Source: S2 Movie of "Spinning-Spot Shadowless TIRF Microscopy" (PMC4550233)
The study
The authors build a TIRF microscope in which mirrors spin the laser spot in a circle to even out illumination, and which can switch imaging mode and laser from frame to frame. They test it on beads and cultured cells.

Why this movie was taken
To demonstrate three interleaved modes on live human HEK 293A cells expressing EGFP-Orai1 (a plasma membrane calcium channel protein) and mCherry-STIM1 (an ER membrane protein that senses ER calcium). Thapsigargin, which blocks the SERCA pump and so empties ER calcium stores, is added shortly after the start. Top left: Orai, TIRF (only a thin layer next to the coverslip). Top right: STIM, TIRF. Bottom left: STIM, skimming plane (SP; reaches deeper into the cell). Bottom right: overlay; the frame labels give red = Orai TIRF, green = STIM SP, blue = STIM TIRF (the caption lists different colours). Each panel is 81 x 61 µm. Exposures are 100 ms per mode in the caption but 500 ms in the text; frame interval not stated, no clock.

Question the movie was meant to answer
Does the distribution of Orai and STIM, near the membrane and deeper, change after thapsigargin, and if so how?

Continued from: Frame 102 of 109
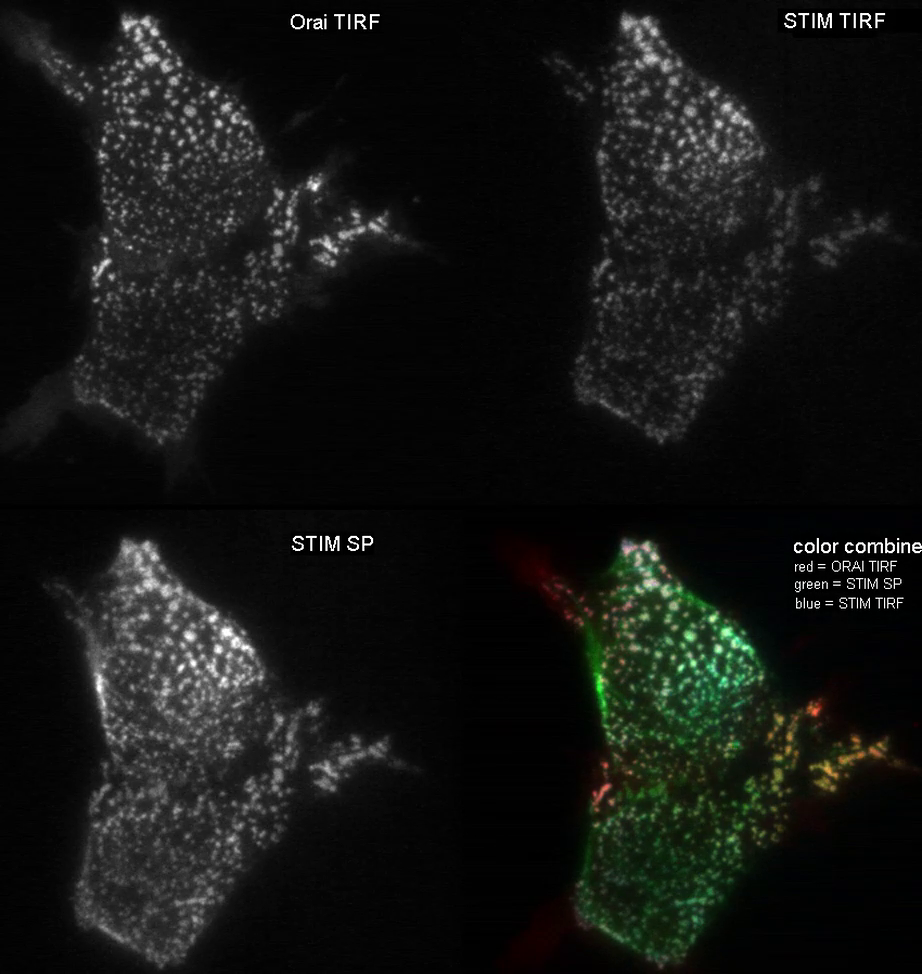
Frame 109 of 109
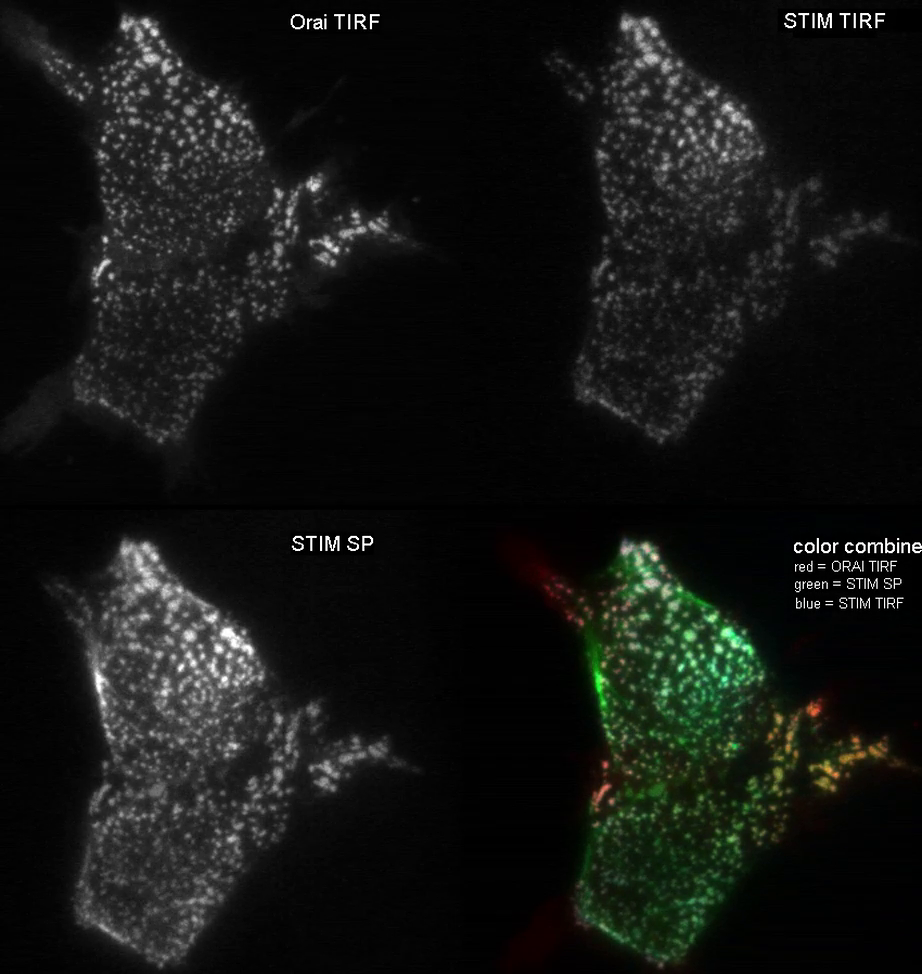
The store-depletion response has nearly plateaued: STIM1 and Orai1 stay paired at ER–plasma membrane contacts, and the spots on the upper cell's flank, in the lower cell and in the side process keep their places with only slight changes in shape and brightness. The exception is the late-responding protrusion, where both proteins' spots still sharpen by about a tenth. Such persistence fits stores that cannot refill while SERCA is blocked, and suggests contacts held by sustained STIM1–Orai1 binding, although individual molecules could still be exchanging.

The proportions differ by region. Relative to STIM1, Orai1 in the side process's spots is about three times brighter than on the upper flank, perhaps because the process draws channels from outlying membrane, or because the cells express the two proteins unequally.

In the deeper plane, STIM1 persists in the inner bundle, a few faint strands and a thin line along the upper cell's outer margin. Overall, both proteins have redistributed: STIM1 from mainly strand-like ER, and Orai1 from a largely even spread, into shared contacts, incompletely in each case.

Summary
These HEK cells show the rearrangement behind store-operated calcium entry. In other work, STIM1 senses loss of ER calcium, oligomerizes, and traps Orai1 where ER touches the plasma membrane, opening the channel. Times here are frame numbers, since the movie has no clock and does not mark drug addition.

Until about frame 30, Orai1 was mostly evenly spread, with some existing spots, and STIM1 lay mainly in moving, strand-like deeper ER. Orai1 spots then began to multiply in the lower cell, and STIM1 built up at the same sites from about frame 37. By frame 63, paired spots filled the lower cell and the upper cell's outer flank. The upper cell's region near the border followed by frame 75. In its outlying protrusion, a STIM1 strand broke up between frames 66 and 75 and became paired spots by frame 88. The lower cell levelled off by about frame 88, while upper-cell spots kept growing, probably by contacts widening or merging. By frame 109 the pattern had nearly plateaued, as expected if blocked SERCA prevents refilling. Calcium itself was not measured.

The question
Yes, both distributions change, and the movie shows this clearly. Near the membrane, Orai1 goes from largely even (frames 1 and 21) to discrete spots (63 to 109), while STIM1 builds up in matching spots and roughly doubles in TIRF. Total Orai1 near the coverslip does not fall as Orai1 between spots and in outer protrusions dims, so it is mainly redistributed rather than bleached. Deeper, STIM1 loses most of its strands and becomes spot-like, although the skimming plane also includes signal from the membrane contacts. Some STIM1 stays in the inner marginal bundle, which fades until about frame 69 and then partly recovers, and some Orai1 stays diffuse in outer protrusions.

Orai1 clustering leads STIM1 accumulation: by about ten frames in the lower cell and on the upper flank, less clearly near the border and in the side process. The movie only partly ties these changes to thapsigargin, because addition is unmarked and there is no untreated control. It does not show STIM1 activation or channel opening.

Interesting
1. Most early spots on the upper flank, about 78% of Orai1's and 77% of STIM1's, lie where Orai1 spots later stand, against about 15% expected by chance (frames 1–21 and 98–109). Existing contacts probably seed the response. I am fairly sure of the match and moderately sure of the cause. Track individual sites with a contact marker such as MAPPER before and after the drug, at low expression.

2. Orai1 gathers before most STIM1 arrives at the same contacts (frames 31 to 62 in the lower cell). STIM1 already at contacts may switch on and trap channels first. The lead is clear at these sites, the cause uncertain. Image STIM1 with a FRET reporter of its activation beside Orai1 and an ER calcium sensor, at low and matched expression.

3. Paired spots in the side process are about three times richer in Orai1 relative to STIM1 than those on the upper flank (frames 98–109). Contacts may bind the proteins in different ratios, perhaps altering channel activity, but the process could belong to another cell with different expression. I am fairly sure of the difference and unsure of its meaning. Outline the cells with a membrane dye, calibrate the ratio with a tandem EGFP–mCherry fusion, and measure local calcium entry after calcium is restored.

